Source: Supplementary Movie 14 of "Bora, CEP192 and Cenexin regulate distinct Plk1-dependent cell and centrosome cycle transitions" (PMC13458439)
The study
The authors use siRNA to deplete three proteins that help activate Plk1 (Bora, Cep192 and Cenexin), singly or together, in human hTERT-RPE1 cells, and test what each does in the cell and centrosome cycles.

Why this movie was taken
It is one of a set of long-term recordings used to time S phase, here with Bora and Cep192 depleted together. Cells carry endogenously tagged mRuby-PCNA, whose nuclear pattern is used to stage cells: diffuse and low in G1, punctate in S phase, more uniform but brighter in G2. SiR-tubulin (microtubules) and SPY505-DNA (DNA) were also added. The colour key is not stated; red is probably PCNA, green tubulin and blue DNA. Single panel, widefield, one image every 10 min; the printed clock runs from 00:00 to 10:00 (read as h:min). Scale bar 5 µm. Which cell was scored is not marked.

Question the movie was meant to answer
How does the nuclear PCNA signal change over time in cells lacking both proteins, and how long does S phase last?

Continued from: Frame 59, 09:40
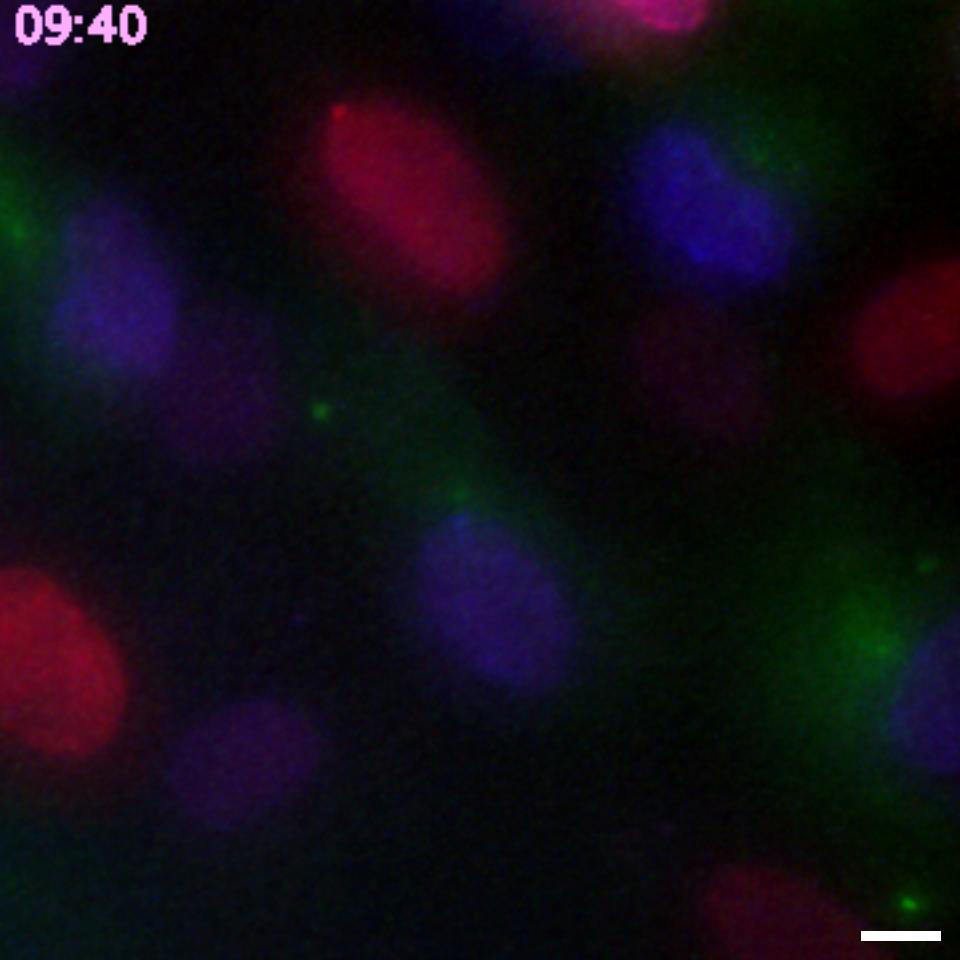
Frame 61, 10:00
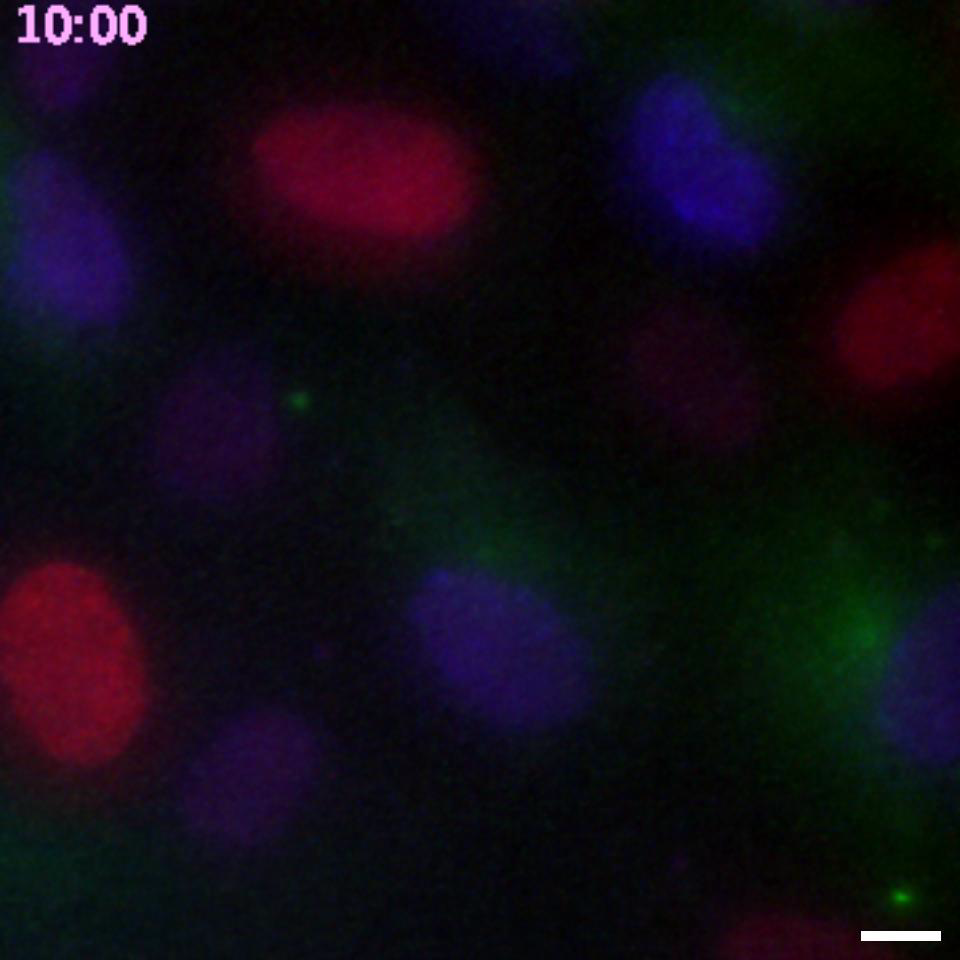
The PCNA-rich cell appears to finish S phase and enter G2. Its last tip focus is weak at 09:50 and no longer distinct at 10:00, leaving smooth nuclear PCNA well above that of the low-PCNA cells, as expected once the final clamps unload. The nucleus turns by roughly 35° meanwhile, so a focus hidden by tilt cannot be excluded, but the stepwise loss since 09:10 favours completion. Distinct foci were visible from 00:50 and finer ones from 00:00, so S phase lasts at least about 9 h 50 min. The control cell filmed in this study also begins with foci but loses the last at 04:20, so this cell takes more than twice as long. That suggests slower replication after depletion rather than arrest. Yet human lines including RPE average 7.6–10.1 h in another study (PMC6423720), and both starts are missed, so one pair of cells cannot prove it.

The presumed G2 nucleus remains even and uncondensed after about 3 h 20 min, and no cell visibly enters mitosis before the recording ends. Whether the remaining Plk1 activation is sufficient for mitotic entry therefore remains untested here. The nucleus that began almost without PCNA ends at about six times its early level, even and without clear foci, probably near S-phase entry.

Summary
PCNA clamps gather at active replication forks, so their nuclear pattern reports progress through S phase. In these Bora- and Cep192-depleted cells, one well-followed cell ran most or all of its replication programme. At 00:00 its nucleus was already PCNA-rich with many fine foci, so it had probably entered S phase. Foci became distinct from 00:50 and lined the nuclear edge by 01:30. Coarser peripheral and interior clusters, typical of mid S, then persisted with little change from about 02:30 to 07:00. From 07:20 they sharpened into fewer, rounder late foci, which disappeared stepwise from 09:10. The last was faint at 09:50 and no longer distinct at 10:00, leaving even PCNA, as expected in G2.

A second cell, with a labelled nuclear rim, showed S-phase foci from about 07:40 until it left view. A third nucleus began almost without PCNA and rose about sixfold, mostly after 05:00, with no gain in DNA stain and no clear foci; it was probably approaching or entering S phase. Another, evenly PCNA-rich from about 06:40, was probably in G2 but had not entered mitosis by 10:00. Many neighbours stayed low in PCNA. Cells kept migrating, often with a microtubule focus beside the nucleus. No mitosis was seen, so the recording does not test Plk1's mitotic role.

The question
Nuclear PCNA changes from many fine foci (00:00) to distinct rim and interior foci (00:50–01:30), large clusters (about 02:30–07:00), fewer round foci (07:20–09:10), dwindling foci (09:20–09:50) and an even signal (10:00). That even signal is about a quarter dimmer than the nucleus was in late S. S phase lasts at least about 9 h 50 min; its end is fairly well shown, although nuclear tilt could hide a last focus, and its start is not captured. The study's control cell, also focal from its first frame, loses its last focus at 04:20, so the depleted cell's visible S phase is more than twice as long. Nearly five hours of it is a prolonged cluster stage. Replication can therefore finish, but probably slowly. One cell per condition cannot prove this: human lines including RPE average 7.6–10.1 h elsewhere (PMC6423720), the missed part of each S phase is unknown, and depletion itself is not visible.

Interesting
First, the study's single-cell S-phase movies seem graded. Foci are visible for about 4 h 20 min in the control, 6 h 40 min without Bora, 8 h 30 min in the Cep192-depleted cell followed, 9 h 50 min here, and about 13 h without Plk1 or without all three activators. S phase may lengthen as Plk1 activation falls. Confidence is moderate for the trend, low for its size, because starts are missed and the scored cells are unmarked. Time many cells from PCNA onset, use DNA fibres to separate slow forks from late origin firing, and test rescue with active Plk1.

Second, neighbouring cells move in opposite directions: one nucleus gains PCNA about sixfold while the central nucleus loses more than half. In RPE-1 cells, rising PCNA accompanies S-phase entry and its loss accompanies cell-cycle exit (PMC5464964). Confidence is moderate for the rise, which DNA stain does not follow, but low for the fall, since its DNA stain also drops and focus may contribute. Compare p21, cyclin A2 and EdU in control and depleted cells.

Third, some cells have isolated tubulin spots, while others have a focus within a broad microtubule haze, one of them in a nuclear indentation. In other work, Cep192 loss weakens interphase centrosomal nucleation and the Golgi compensates, including in RPE1 cells (PMC4074188). The hazes could be Golgi-based arrays, and the spots weakly nucleating centrosomes, cilia or defocused asters. Confidence is low. Stain Cep192, γ-tubulin, GM130 and ARL13B, and test microtubule regrowth.

